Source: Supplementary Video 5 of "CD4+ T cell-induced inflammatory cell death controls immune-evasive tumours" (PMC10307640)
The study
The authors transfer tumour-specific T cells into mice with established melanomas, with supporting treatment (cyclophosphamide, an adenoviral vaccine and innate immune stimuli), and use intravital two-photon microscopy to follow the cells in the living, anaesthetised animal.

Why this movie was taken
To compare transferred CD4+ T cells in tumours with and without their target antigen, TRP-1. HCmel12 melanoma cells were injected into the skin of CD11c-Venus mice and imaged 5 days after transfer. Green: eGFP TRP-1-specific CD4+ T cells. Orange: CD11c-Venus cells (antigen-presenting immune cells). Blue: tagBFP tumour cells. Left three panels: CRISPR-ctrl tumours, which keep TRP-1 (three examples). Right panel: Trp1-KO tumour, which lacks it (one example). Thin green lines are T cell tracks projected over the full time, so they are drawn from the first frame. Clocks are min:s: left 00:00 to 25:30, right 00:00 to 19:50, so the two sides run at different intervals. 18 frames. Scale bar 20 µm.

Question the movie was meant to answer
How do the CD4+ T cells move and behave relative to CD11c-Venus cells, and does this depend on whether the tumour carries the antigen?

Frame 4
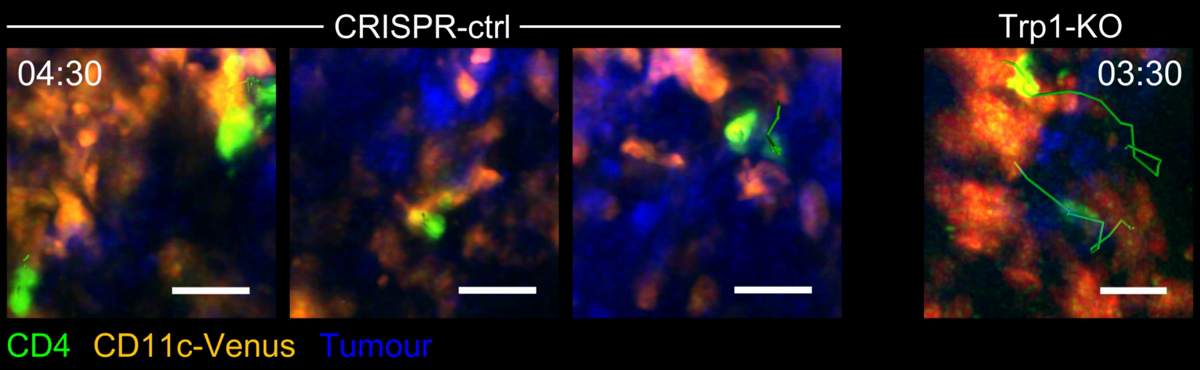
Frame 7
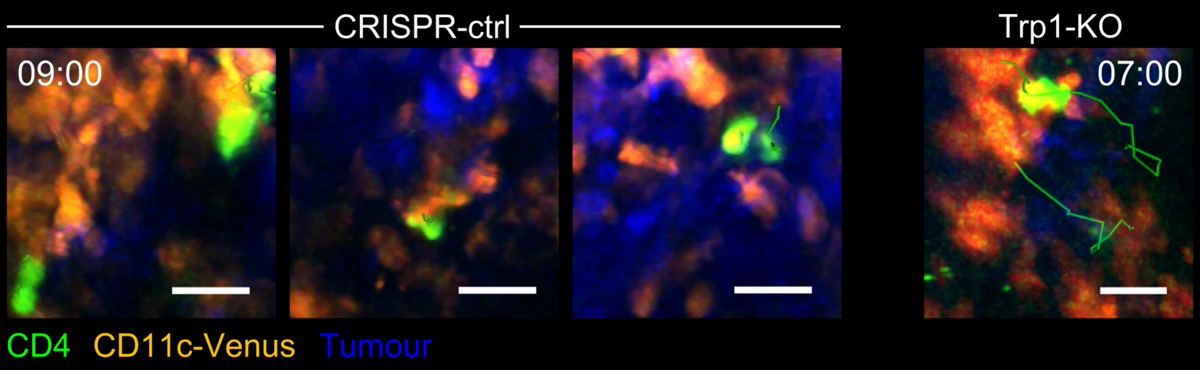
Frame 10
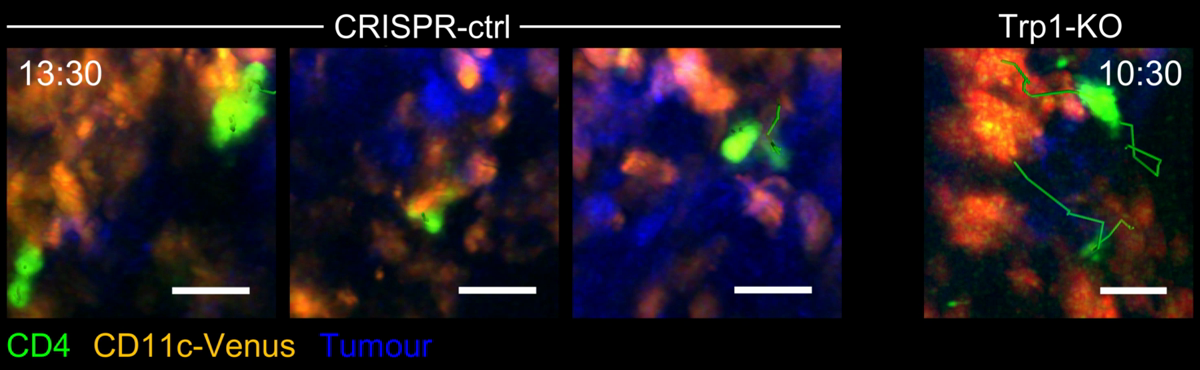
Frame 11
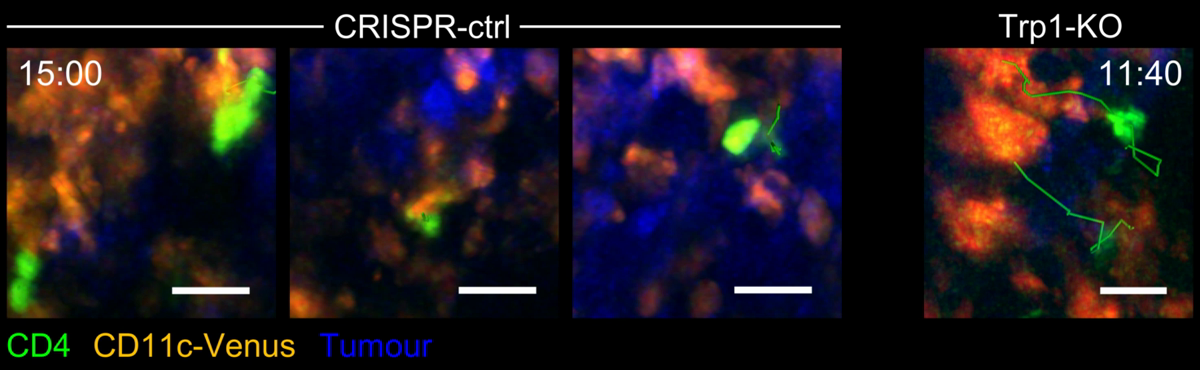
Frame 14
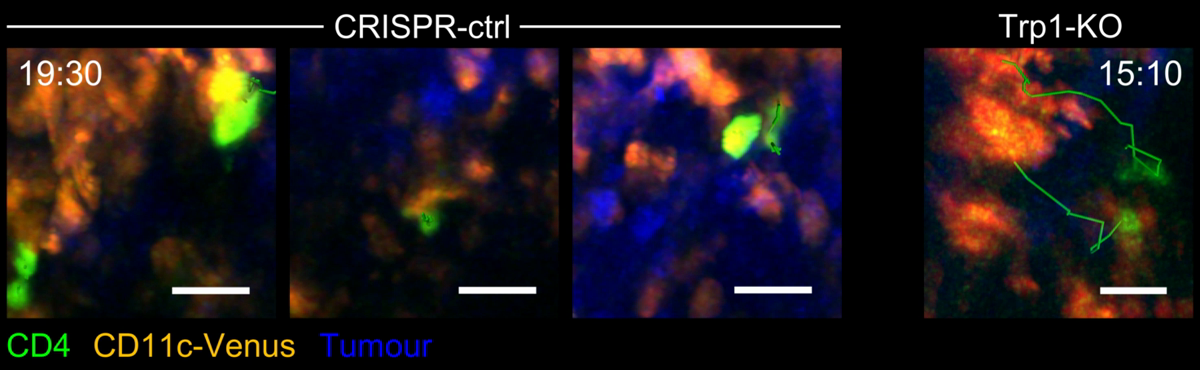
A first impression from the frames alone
A T cell passes a CD11c-Venus cell that may carry tumour material and does not stop. Seen: one small CD11c-Venus cell shows mixed Venus and tagBFP signal. The T cell overlaps or lies beside it at 07:00 to 10:30, then leaves. Similar mixed-signal cells lie near T cells in the control panels. Established: CD11c+ cells can engulf tumour material and present it on MHC class II. Inference: if the mixed signal is engulfed tagBFP, this is a local comparison in which tumour cargo is present but TRP-1 is absent, and the T cell moves on. Overlap in depth could produce the same mixed signal.

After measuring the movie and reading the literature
"Tumour-laden" cell overlaps a static blue band
In the one antigen-free tumour shown, one T cell passes one small immune cell without stopping, but the blue that seemed to be swallowed tumour material mostly belongs to a straight, nearly still blue band lying across that cell's position.

The first reader saw a T cell pass a small CD11c-Venus cell of mixed colour in the antigen-free tumour and wondered whether that cell held engulfed tumour material which the T cell ignored. The test that would decide it, a z-stack with the second-harmonic channel, is not in the file.

The passage is real in two dimensions, for one T cell. Its centre comes within 4-8 µm of the small cell between 07:00 and 10:30, it moves at 3.3-6.2 µm/min in five of five frames, and is clear by 11:40. The paper counts a cell as arrested below 2 µm/min. Whether they touched in depth is unknown.

The cargo is not supported. Viewed alone, the blue channel shows a straight band running down across the pink cell, with a second band beside it. The band is visible where Venus is absent in 18 of 18 frames and holds its line within about 1 µm. Venus cells off it carry only background blue. When a second Venus lobe arrives on its lower end, blue does not follow, in two of two windows; and frame-to-frame changes in blue and Venus are unrelated in all seven windows. The pink colour is therefore mostly overlap.

Two results went the other way. In two of seven windows, blue relative to the band above does follow Venus over time (rho 0.69 and 0.52, uncorrected). And the same pixels are 10-14 grey levels bluer with Venus in part of the band, against 3-5 elsewhere. A shared slow trend or the band's brighter end could produce both, but a small true cargo remains possible; only a cargo of a tenth to a fifth of the Venus signal would clearly have shown.

What the band is was not tested. It fades 29-38% while tumour blue fades 77%, which suits a fibre, but focus change could also do that, and the Methods give second-harmonic light its own detector.

In six panels of Videos 5 and 6, no panel's median shows extra blue in Venus segments, although some cell-frames in two panels were high and not followed up. This says nothing about dim or degraded antigen.

The paper already reports less arrest, faster movement and shorter contact without TRP-1, and Fig. 2i appears to show this field. It does not, in what I read, score tagBFP in Venus cells. The nearest other opened paper follows melanoma fluorescence into lymph-node macrophages, without T cell dwell. Nothing new is established: the behaviour is published, and the cargo comparison rests on an overlap.

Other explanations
(1) Engulfed tagBFP in the Venus cell as the main source of the blue: about 8%. For: 2 of 7 windows correlate with red, same-pixel excess 10-14; the authors' model has DCs phagocytose tumour antigen. Against: band shape, persistence without Venus in 18 of 18 frames, no blue with the late lobe in 2 of 2 windows. A small cargo on top of the band is the novel case.
(2) Band is an elongated tumour cell or strand at another depth: about 15% as the band's identity, still an overlap. For: tagBFP channel. Against: straight, with a parallel neighbour, fading 29-38% against 77%; focus change could explain the fading difference.
(3) Venus or eGFP bleed-through: about 2%. Against: Venus off the band has blue 24-28.
(4) T cell passes at another depth without touching: cannot be excluded in 2D. Z-steps were 4 µm; the cell dims later, G 196 to about 100.
(5) T cell does not stop for reasons unrelated to antigen: cannot be excluded, n = 1.

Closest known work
PMC10307640 (source; opened): same T cells, tumours and probably same field; reports antigen-dependent arrest on CD11c-Venus cells; does not score tagBFP cargo in what I read. PMC4358226 (opened by keyword passages): B16.F10-tdTom melanoma particles inside or beside CX3CR1-GFP macrophages in draining lymph node by two-photon, with collagen second-harmonic signal shown separately in blue; same idea of tumour-derived fluorescence in or beside a phagocyte, but lymph node, different reporter, B cell setting, no T cell dwell. PMC8913931 (not opened; abstract start): collagen/myosin second-harmonic and autofluorescence in two-photon skin imaging; same confounder. PMC3311997 and PMC4254577 (recalled leads) were not in the open collection. Left as new: nothing established; only the untested T cell dwell on cargo-positive, antigen-free cells.

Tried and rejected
Within-frame red-blue correlation in the band: not used as a cargo test because the band itself is brighter near its lower end; it does read positive in 17 of 18 frames. Pooled same-pixel difference of 11 was split by row; the excess sits in 2 of 4 bins. T cell segmentations in checks (merged with track lines) and 18 (mask error) failed and were replaced; positions after frame 13 are dim. Control-panel mixed cells look like Venus over broad blue and medians show no enrichment, but high individual cell-frames in ctrl1 and isotype were not followed up. The second KO T cell was not scored against cargo. Duplicate frames: none (differences 6.6-9.9). Red is often saturated or clipped, so red ratios were avoided.

